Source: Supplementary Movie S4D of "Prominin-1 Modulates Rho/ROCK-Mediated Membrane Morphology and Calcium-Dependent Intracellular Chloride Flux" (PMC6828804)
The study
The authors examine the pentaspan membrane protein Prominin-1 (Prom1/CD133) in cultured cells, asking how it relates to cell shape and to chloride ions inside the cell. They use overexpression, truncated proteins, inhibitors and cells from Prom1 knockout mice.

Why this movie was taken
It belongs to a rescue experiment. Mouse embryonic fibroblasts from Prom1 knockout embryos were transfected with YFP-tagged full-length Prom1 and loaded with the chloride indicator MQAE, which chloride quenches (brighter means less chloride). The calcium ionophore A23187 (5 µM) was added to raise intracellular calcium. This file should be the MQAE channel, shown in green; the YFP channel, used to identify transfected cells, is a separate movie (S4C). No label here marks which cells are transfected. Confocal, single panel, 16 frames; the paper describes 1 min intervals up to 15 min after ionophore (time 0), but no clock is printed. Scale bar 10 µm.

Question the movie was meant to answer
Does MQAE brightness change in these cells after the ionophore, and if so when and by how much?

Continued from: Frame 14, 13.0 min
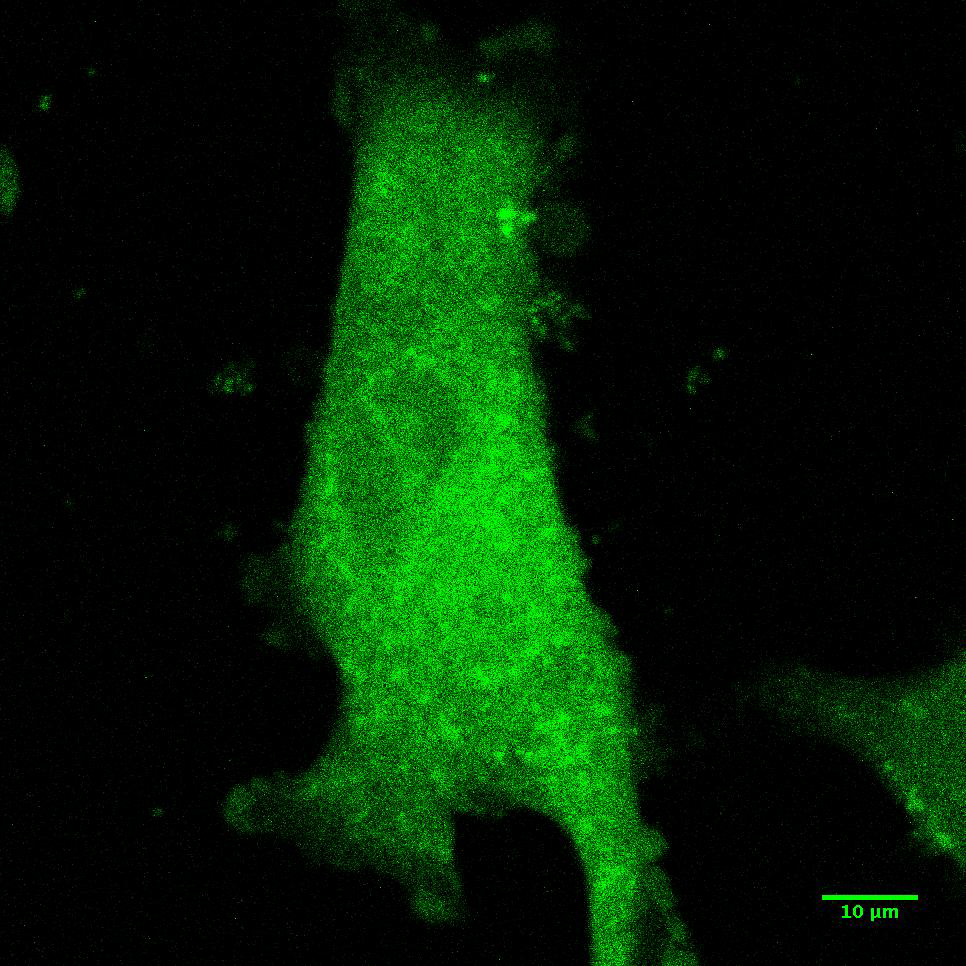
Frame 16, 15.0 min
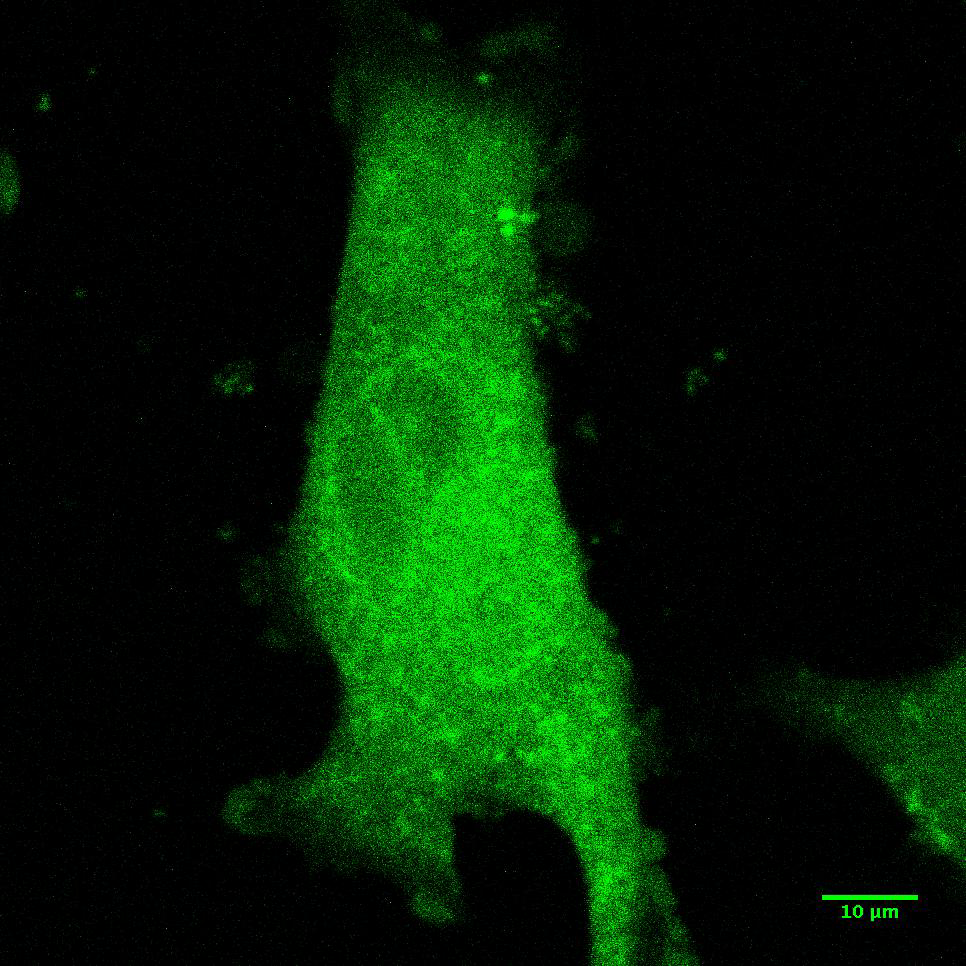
The fibroblast ends the fifteen-minute recording in the same near-steady state, with no late rise to report net chloride loss. The cytoplasm behind the nucleus is about as strong as at thirteen minutes, so the slight dimming noted then did not continue, which weakens slow chloride re-entry as its cause. The neighbour's body also holds nearly steady.

The faint flank projections and the neighbour's thin process fade by about a tenth, fitting a small rise of the section. Both nuclear lobes keep their contrast, and the boundary between them is a narrow bright line beside the now fainter round body, favouring a cytoplasm-filled fold lying next to a nucleolus.

The cell keeps its spread shape and its label. This steadiness is not shared by the companion channel of the same cell, where the neighbour, the nucleus and the large swelling are still brightening slightly in these last minutes. If that channel is the MQAE one, chloride could still be falling while this signal stays flat. Linking either behaviour to Prom1 would need the channels confirmed and untransfected cells.

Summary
These Prom1-knockout fibroblasts should brighten in MQAE if an ionophore-driven calcium rise lets chloride leave. Whether this file is MQAE is doubtful: the companion channel shows the same cells displayed like the paper's other MQAE movies, and two sister files displayed like this one look like GFP and membrane-protein channels, so this may be Prom1-YFP. The diffuse fill, unlike a membrane protein, leaves that open. At 0 min the central cell is cut low, near the substrate. At 1 min the section is much higher and the body about 1.8 times brighter. At 2 min the plane changes part-way through the scan: the front, still cut low, matches 0 min within about 5%, while the body beyond is 1.4–2 times brighter. The jump is therefore mainly optical. From 3 to 15 min the body drifts down about 7%, with small fluctuations that follow focus. The cell keeps its outline and label, so prolonged ionophore exposure causes no gross contraction, overall swelling or membrane rupture. Rounded flank swellings persist without visible cycling.

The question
Not answered by this file. Signal behind the nucleus rises about 1.8-fold from 0 to 1 min, then stays roughly level to 15 min; the neighbour's body rises about 1.7-fold by 2–3 min. These gains accompany a higher section, and the only matched comparison, the front at 0 and 2 min, shows no rise. If this is MQAE, there is no demonstrable response and a large chloride fall by 2 min is unlikely, though dye loss could mask a small one. The companion channel behaves differently: at roughly similar sections it is clearly brighter by 5 min than at 0, and from 3 to 15 min the neighbour gains about 37% and the nucleus about 25%, while the body saturates. If that channel is MQAE, it is the one suggesting gradual chloride loss, in both cells. Attribution to Prom1 needs confirmed channels, fixed focus, knockout controls and vehicle-treated cells.

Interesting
1. The large front-flank swelling, about 6–7 µm across, is faint at 0 min, sharp at 1 min and unchanged in size at 15 min; those along the trailing process also persist. They could be stalled blebs with weak cortical actin, or Prom1-related protrusions. Persistence is fairly certain; identity is not. Z-stacks with membrane and actin markers, with and without Prom1 or myosin inhibition, would test this.

2. The nucleus shows two dark lobes divided by a narrow bright line, with a separate round body beside it in the front lobe; both channels show the pair. A cytoplasm-filled fold next to a nucleolus seems likeliest; two apposed nuclei remain possible. Confidence is moderate. DNA, lamin and nucleolar staining in three dimensions would decide, and would show whether knockout cells have such folds often.

3. Clusters of bright puncta sit on the substrate, and a similar cluster on the cell's flank looks fuller from 2–3 min than at 0 min; compact bodies beside the trailing process are bright only at 1 min, when the section is highest. Focus probably explains both changes. They could be released vesicles, migrasome-like structures or debris; confidence is low. Prom1 overexpression does release extracellular vesicles in other cells (PMC11405016). Tetraspanin-4 and Prom1-YFP imaging, plus long-term tracking, would test a cellular origin.

